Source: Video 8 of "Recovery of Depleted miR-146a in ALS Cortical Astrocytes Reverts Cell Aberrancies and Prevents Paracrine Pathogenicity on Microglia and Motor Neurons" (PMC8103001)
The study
The authors culture astrocytes from the cerebral cortex of 7-day-old wild-type mice and SOD1-G93A (mSOD1) mice, an ALS model, for 13 days in vitro. They test how raising the microRNA miR-146a (pre-miR-146a), or adding the immunomodulatory compound dipeptidyl vinyl sulfone (VS), affects the mSOD1 astrocytes.

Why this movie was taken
It is one of a set covering wild-type, untreated mSOD1 and treated mSOD1 astrocytes, without stimulation or with 100 µM glutamate. From the text and file order, this one is most likely VS-treated mSOD1 astrocytes (10 µM VS, 24 h) with glutamate; the file has no descriptive caption, so this is not certain. Cells are loaded with the calcium dye Fura-2. Pseudocolour shows the 340/380 nm ratio; a higher ratio means higher intracellular calcium. Single field, 40x objective. In the experiments, image pairs were taken every 250 ms, with 5 min of baseline, then glutamate and 10 min more. Which part the movie covers and its playback speed are not stated; no clock or scale bar is visible.

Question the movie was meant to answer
Does intracellular calcium change in these astrocytes over the recording, and if so, in which cells and how?

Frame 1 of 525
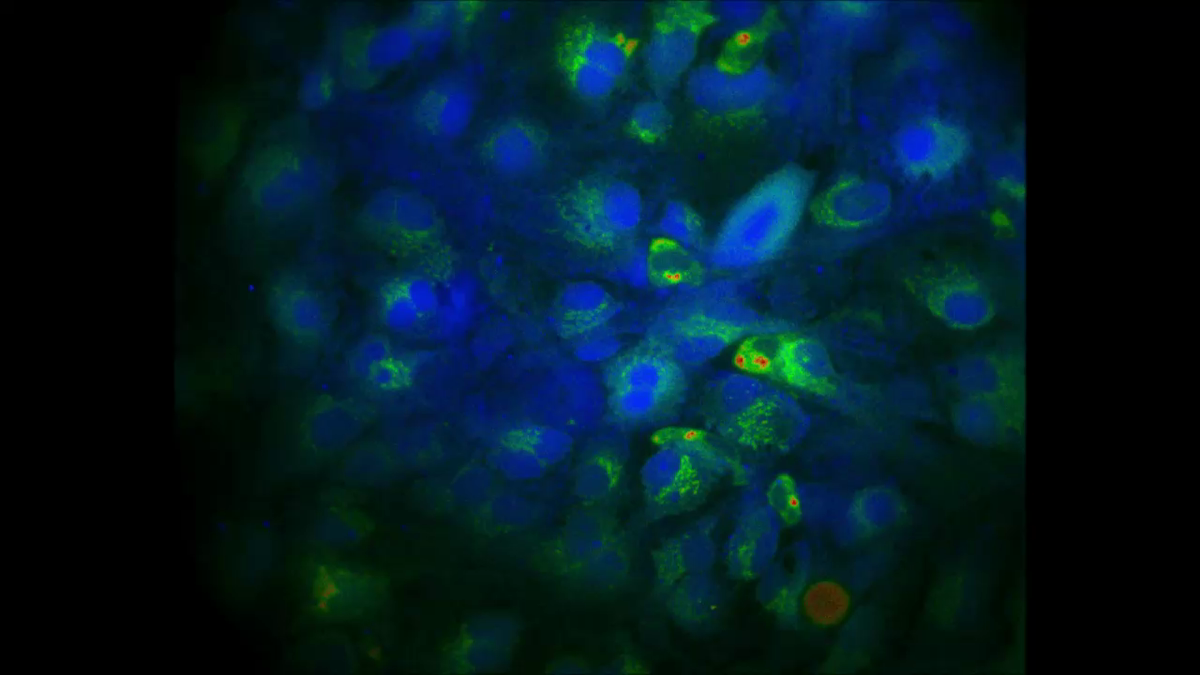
These are cortical astrocytes from mSOD1 mice, probably VS-treated, grown as a crowded sheet of flat, touching cells. Astrocytes normally keep cytosolic calcium near 100 nM by pumping it into the ER and out across the plasma membrane. Glutamate can raise it through mGluR5, which drives IP3-triggered ER release, and through ionotropic receptors or transporter-linked sodium entry; gap junctions and ATP can pass the signal to neighbours. The experiment asks how these mutant cells handle calcium when glutamate arrives.

At this moment most of the sheet looks at rest: the Fura-2 ratio is low across nuclei and much of the cytoplasm, with no group of neighbours raised together. Many cells have a higher, granular ratio beside the nucleus, where ER, mitochondria and lysosomes gather. This may reflect organelle calcium, but Fura-2 trapped in organelles would look the same. The spindle-shaped cell has a modestly, evenly raised cytoplasm around a low-ratio nucleus. A few small, compact cells carry the highest ratios in juxtanuclear spots; they could be stressed astrocytes or contaminating microglia. The round, evenly high body without a visible nucleus is probably a dying, detached cell. One frame cannot separate steady differences from transients, nor show whether glutamate is already present.

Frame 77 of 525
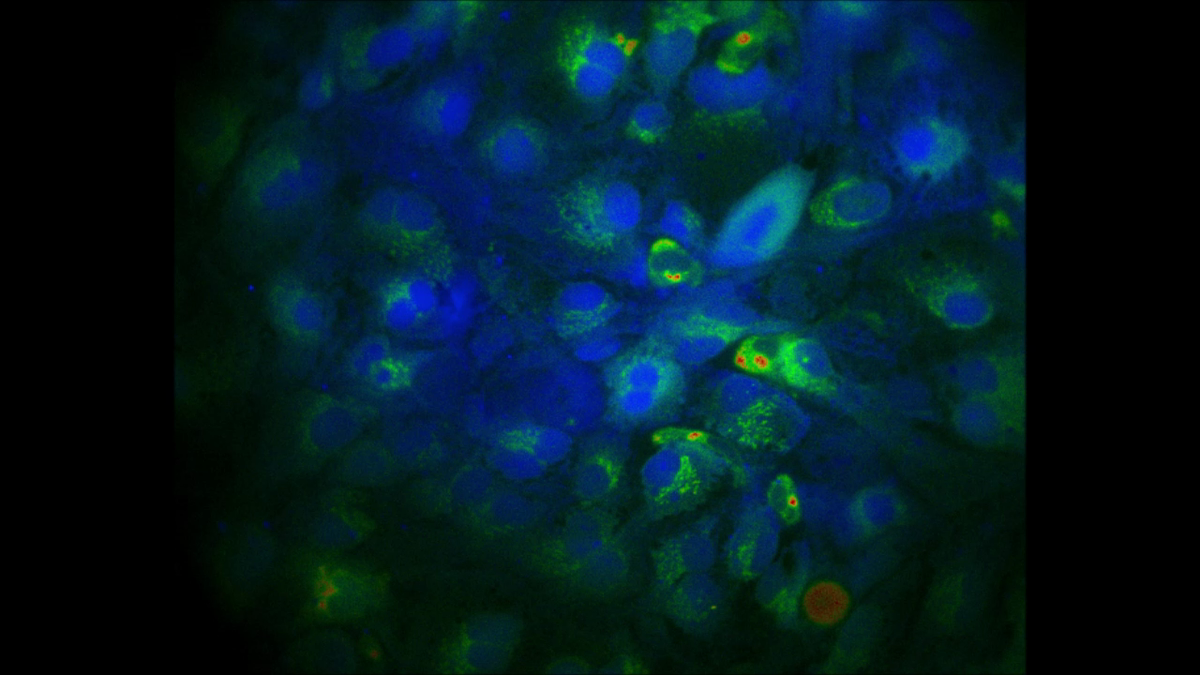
The spindle-shaped cell fires a calcium transient. Its Fura-2 ratio climbs first in the cytoplasm at its tapered outer end, from frame 16, fills the rest of the cell body by frame 31, and has largely fallen back by frame 61, remaining slightly above the start now. Each picture is held for 15 frames, so the speed of the front is not resolved. A rise that begins at one end and spreads suggests local entry or IP3-triggered ER release, amplified as calcium opens further IP3 receptors; SERCA and plasma-membrane pumps would then clear it. The nuclear ratio rises only weakly, perhaps through pores, though out-of-focus cytoplasm could contribute.

A second cell, cut off by the top edge above the binucleate cell, goes from a low resting ratio to a strong rise between frames 46 and 76, as the spindle cell recovers. The cells between them do not follow, so gap-junction spread is unlikely and separate firing fits better. A bath-wide glutamate response would probably recruit many cells, but the timing of addition is unknown.

The granular perinuclear signal in most cells holds steady, favouring organelle calcium or trapped dye. The exception is a high-ratio spot beside the two-nucleus granular cell at the top left, which drops by about frame 31 and is back by 61, so it may be a live signal in a small process, or focus.

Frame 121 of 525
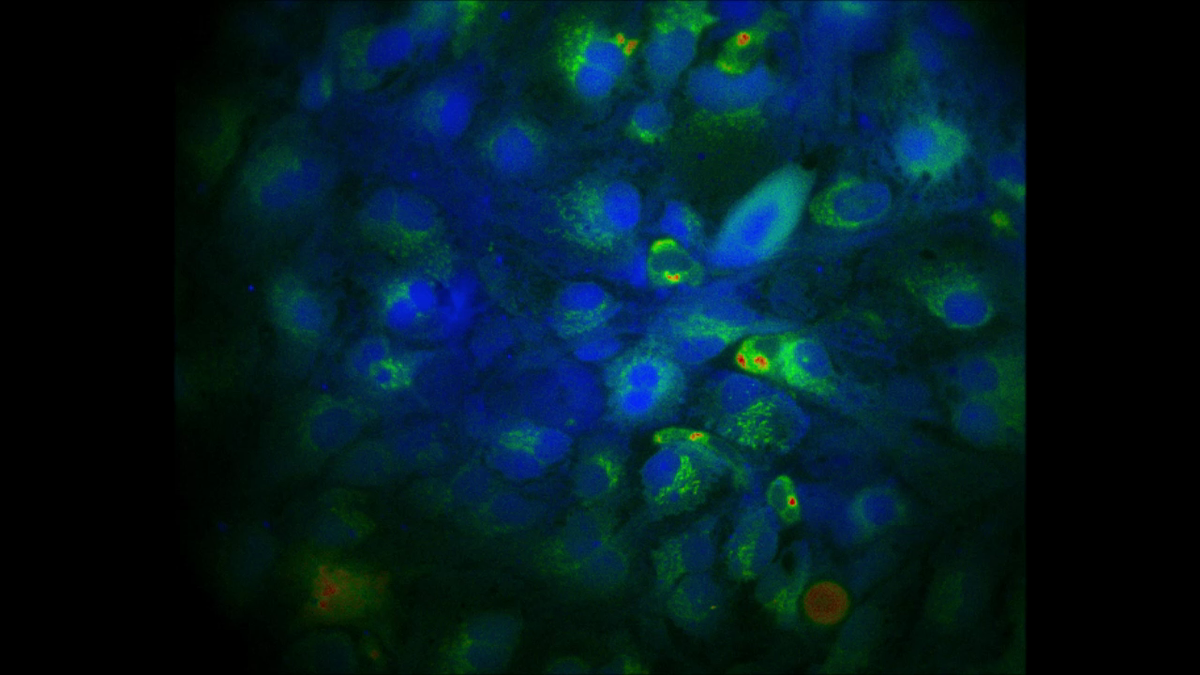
The upper-right astrocyte starts a calcium rise and several separate cells start with it. Its Fura-2 ratio creeps up in part of its lamella from about frame 91, then climbs clearly at frame 121 through the perinuclear cytoplasm, the broad lamella and, more weakly, the nucleus. This would fit IP3-triggered ER release amplified by calcium itself, although entry across the membrane could look similar.

The binucleate cell near the top begins a small rise over its nuclei at the same time, and a dim granular cell farther left on the top edge is also up. A dim cell at the lower left rises step by step from about frame 91 and now carries a high ratio across its whole body; its dye signal is weak, but the steady climb argues for a real calcium rise. Near-simultaneous starts in cells that do not touch would fit an agonist such as glutamate or ATP reaching the bath, though chance overlap is possible and most cells do not respond.

The cell cut off by the top edge has meanwhile cleared its rise completely. The spindle-shaped cell holds its slightly raised level, with leak or store-operated entry perhaps balancing its pumps. The granular cell lying between it and the upper-right astrocyte does not respond, so a wave passed directly between those two seems unlikely.

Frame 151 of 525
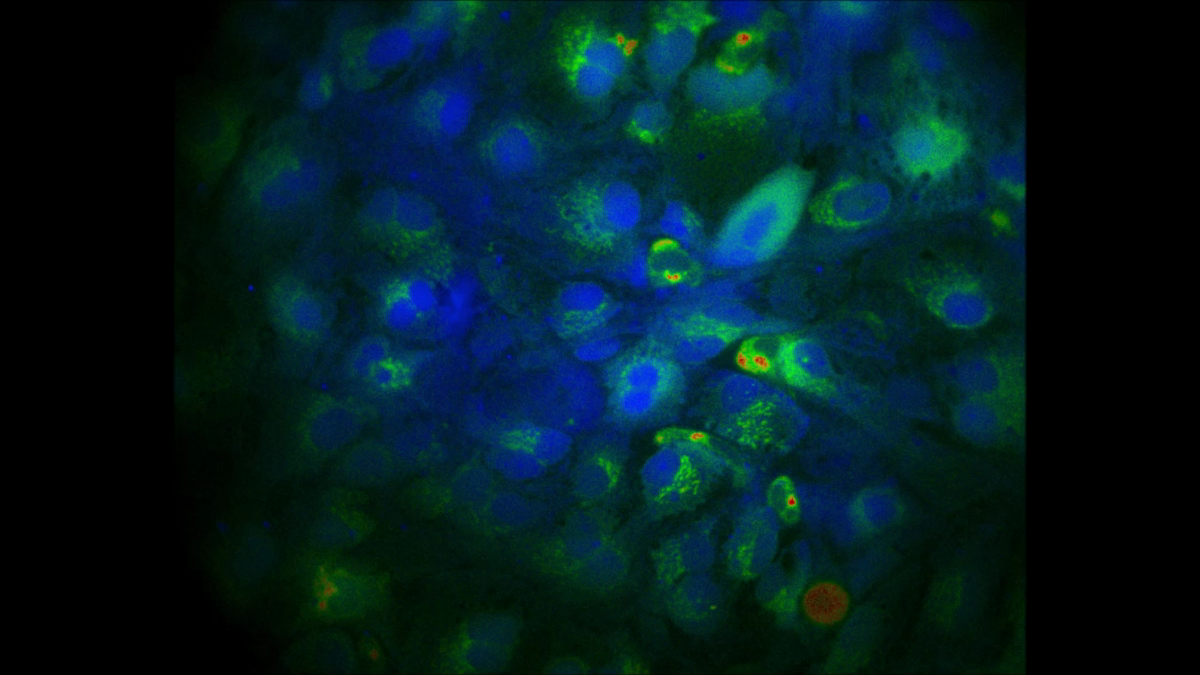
The upper-right astrocyte carries its calcium rise to a plateau rather than a brief spike. Its perinuclear Fura-2 ratio climbs further by frame 136 and stays high, while its nucleus has also moved up from the resting level, probably as calcium enters through its pores. A sustained level means that release or entry is keeping pace with SERCA and plasma-membrane pumps. Store-operated entry is one plausible source: SOD1-G93A spinal cord astrocytes have more of it and less SERCA2 than controls (PMC6829245), though whether that holds in these cortical cells is not tested here.

The binucleate cell near the top joins in with a slower, steady climb over its nuclei and the wide dim cytoplasm below them. The spindle-shaped cell is also rising again, modestly, with its tapered outer end and near flank highest, as in its first transient; that repeat suggests a favoured site of release or entry there. The granular cell between the spindle cell and the upper-right astrocyte stays unchanged, so their overlap does not show direct coupling; a shared diffusible stimulus such as ATP or glutamate remains possible.

The dim lower-left cell has already recovered, rising and falling smoothly over several pictures, as expected of a slow calcium transient. The dim granular cell at the top left is falling too. Most other cells are quiet.

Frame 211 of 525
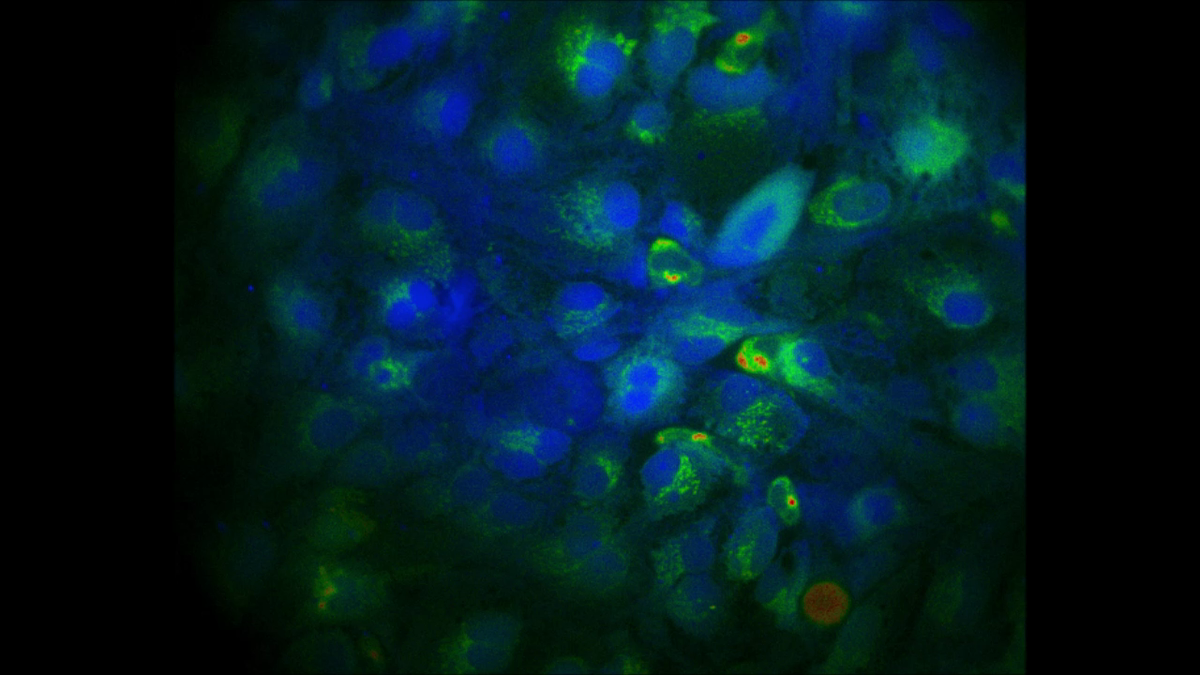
The spindle-shaped cell and the binucleate cell near the top recover slowly while the upper-right astrocyte keeps its plateau. The spindle cell's Fura-2 ratio drifts down through the interval, and the difference between its outer end and the rest of the cytoplasm has nearly gone. SERCA and plasma-membrane pumps are probably slightly outpacing a continuing leak or store-operated entry. The upper-right astrocyte stays well above its starting level in cytoplasm and nucleus, with only small dips.

The binucleate cell peaks near frame 166, over its nuclei and the broad cytoplasm below, then falls by about half. Its rise and fall each take several pictures, slower than the spindle cell's first transient, which suggests slower IP3 production or pumping, or a smaller release.

New activity appears elsewhere. A dim elongated cell in the lower half fires once near frames 166–181, and a dim cell just above the lower-left one rises by the current frame. The granular cell beside the spindle cell also begins a modest rise over its nucleus. The high-ratio spot beside the two-nucleus granular cell at the top left drops from about frame 196 while that cell's nuclei stay low, so it could be local calcium falling in a small process, although movement or focus would look similar. The sheet still shows scattered, staggered events and no collective response.

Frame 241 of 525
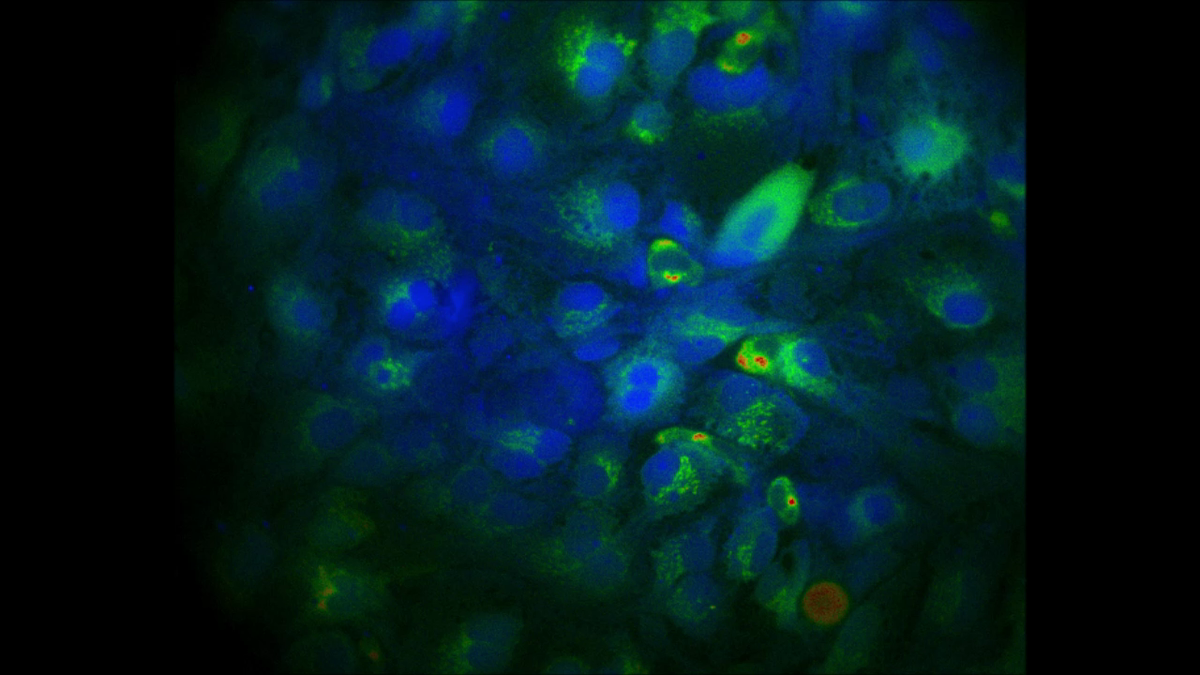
The spindle-shaped cell fires a third, stronger calcium rise, after its Fura-2 ratio had kept drifting down until frame 241. Its cytoplasm is sharply raised, most at the tapered outer end and along one flank, while the opposite end stays low and the nucleus rises less. Repeated rises favouring the same end suggest a polarised cluster of IP3 receptors or entry channels, with SERCA probably refilling the ER between events. mGluR5 can drive such oscillations in cultured cortical astrocytes (PMC10886878), but astrocytes also oscillate spontaneously.

The upper-right astrocyte fires a brief spike on top of its plateau: its cytoplasm, lamella and especially its nucleus jump at frame 226, then drop back to the earlier plateau by now. Its calcium release can therefore still switch on and off while the raised level persists.

The cell cut off by the top edge fires for a second time, from about frame 226, to a level like its first and about 165 frames after it. The binucleate cell near the top returns to its resting ratio, and the granular cell beside the spindle cell loses the modest rise it had shown over its nucleus. With cells moving in opposite directions, separate oscillators with their own timing fit better than one common trigger.

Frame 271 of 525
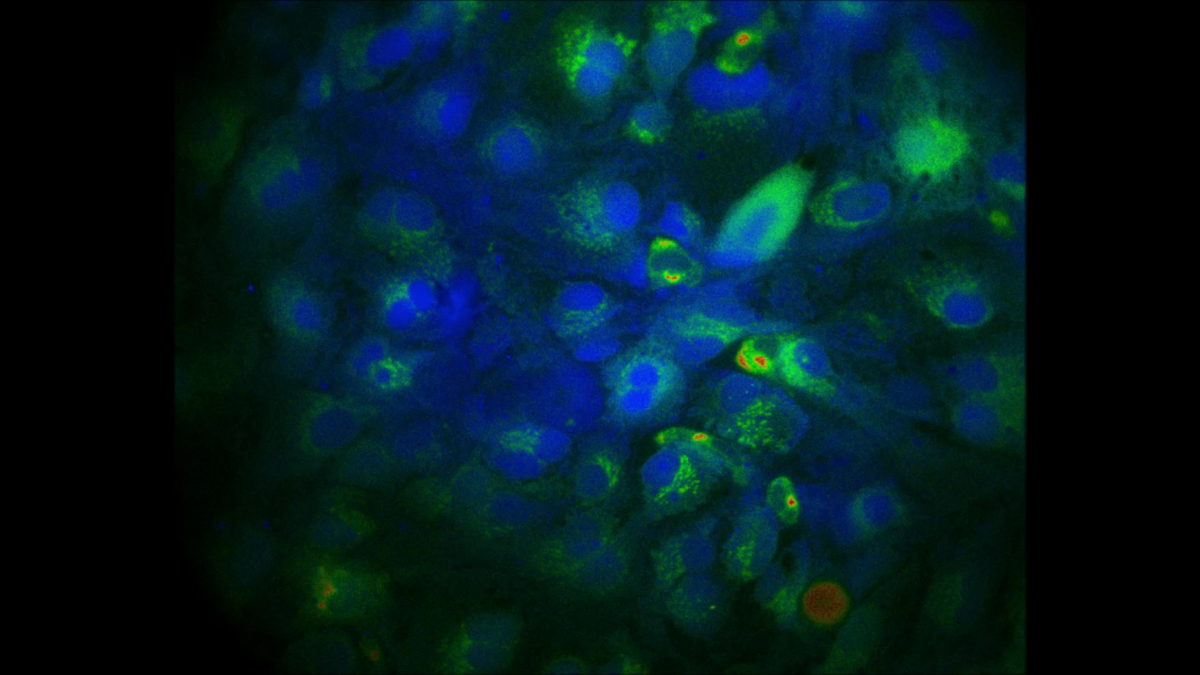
The upper-right astrocyte spikes again, 45 frames after its last spike, so its plateau has broken into repeated events. Its Fura-2 ratio eases slightly until frame 271, nucleus included, then jumps through the perinuclear cytoplasm, the surrounding lamella and the nuclear region, which now barely stands out. A pause followed by an abrupt, cell-wide return fits a release cycle: SERCA probably refills the ER and IP3 receptors recover until calcium-induced release can fire again. Renewed entry remains possible.

The spindle-shaped cell sustains its third rise, with the tapered outer end and flank still high, the opposite end low, and at most a slight decline by the current frame. Its nucleus rises further one picture after the cytoplasm, before easing, which fits calcium following through the nuclear pores. Release or entry is nearly matching clearance.

The cell cut off by the top edge has cleared its second rise back to rest, and the dim elongated cell in the lower half fires again across its cytoplasm. The granular cell between the spindle cell and the upper-right astrocyte is back to its starting level. These events are again staggered, so independent oscillators still fit best, and there is no collective glutamate response.

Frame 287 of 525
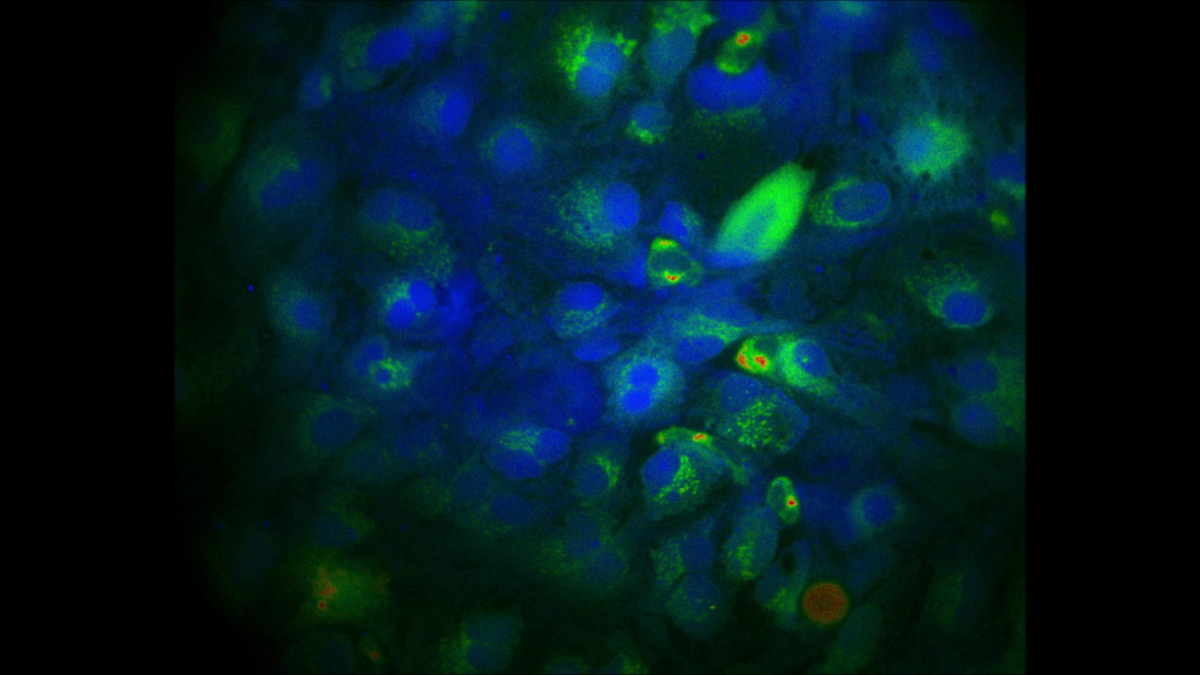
The spindle-shaped cell fires again before recovering from its third rise, reaching its highest calcium so far. Its Fura-2 ratio, already raised at frame 271, is clearly higher throughout most of the cytoplasm by the current frame. The tapered outer end and the same flank remain highest. The nucleus now rises strongly too, though it stays below the cytoplasm. This new release or entry, stacked on an elevated baseline, suggests that its stores were not exhausted; calcium already in the cytosol may also have sensitised its IP3 receptors. The persistently low opposite end could belong to an overlapping neighbour, which would weaken the case for a polarised source.

The upper-right astrocyte is already clearing its latest spike: its perinuclear cytoplasm and lamella fall, and its nucleus stands out again as lower. It returns to the same raised level as before the spike, probably because release stopped while a slower leak or entry continued.

The dim lower-left cell is climbing again, step by step as in its first rise, and the dim elongated cell in the lower half has fallen back. The granular cell between the two main oscillators stays unchanged. Cells moving in opposite directions favour cell-autonomous activity over a collective glutamate response.

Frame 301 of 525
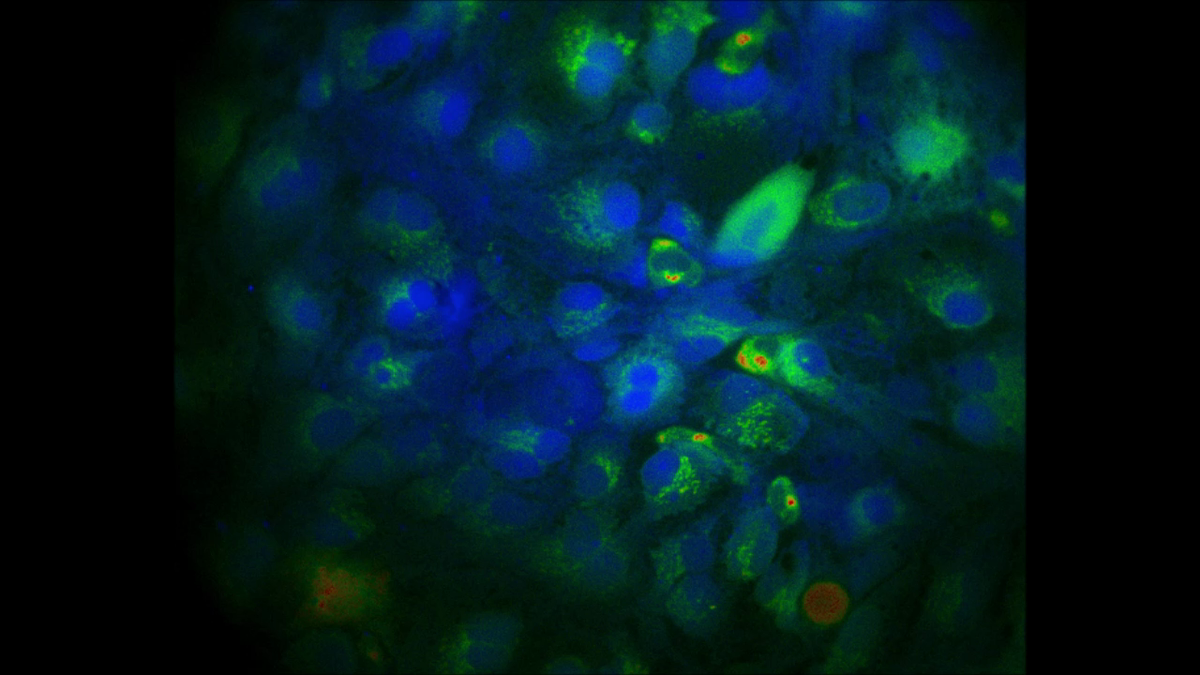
The two main oscillators swap direction again. The spindle-shaped cell is clearing its latest peak: its Fura-2 ratio drops across the cytoplasm, including the tapered outer end and flank, and over the nucleus, but stays well above its starting level. SERCA and plasma-membrane pumps now outpace release or entry, probably because IP3 receptors have closed, while a residual influx may prevent full recovery.

The upper-right astrocyte starts another rise without ever having returned to rest. Its lamella and nuclear region climb again, so the nucleus stands out less. This comes 30 frames after its last spike, against 45 between the two before, so release is recurring at a fairly steady pace and its stores are probably being refilled each time.

The dim lower-left cell reaches a second peak across its whole body, as high as its first and 180 frames after it. Such a slow, regular return is typical of a calcium oscillator with its own period, set perhaps by IP3 production and store refilling. The granular cell between the two main oscillators is only beginning to rise slightly over its nucleus, so it gives no sign of carrying a signal between them. The cells keep different periods and phases, which fits separate oscillators rather than a collective glutamate response.

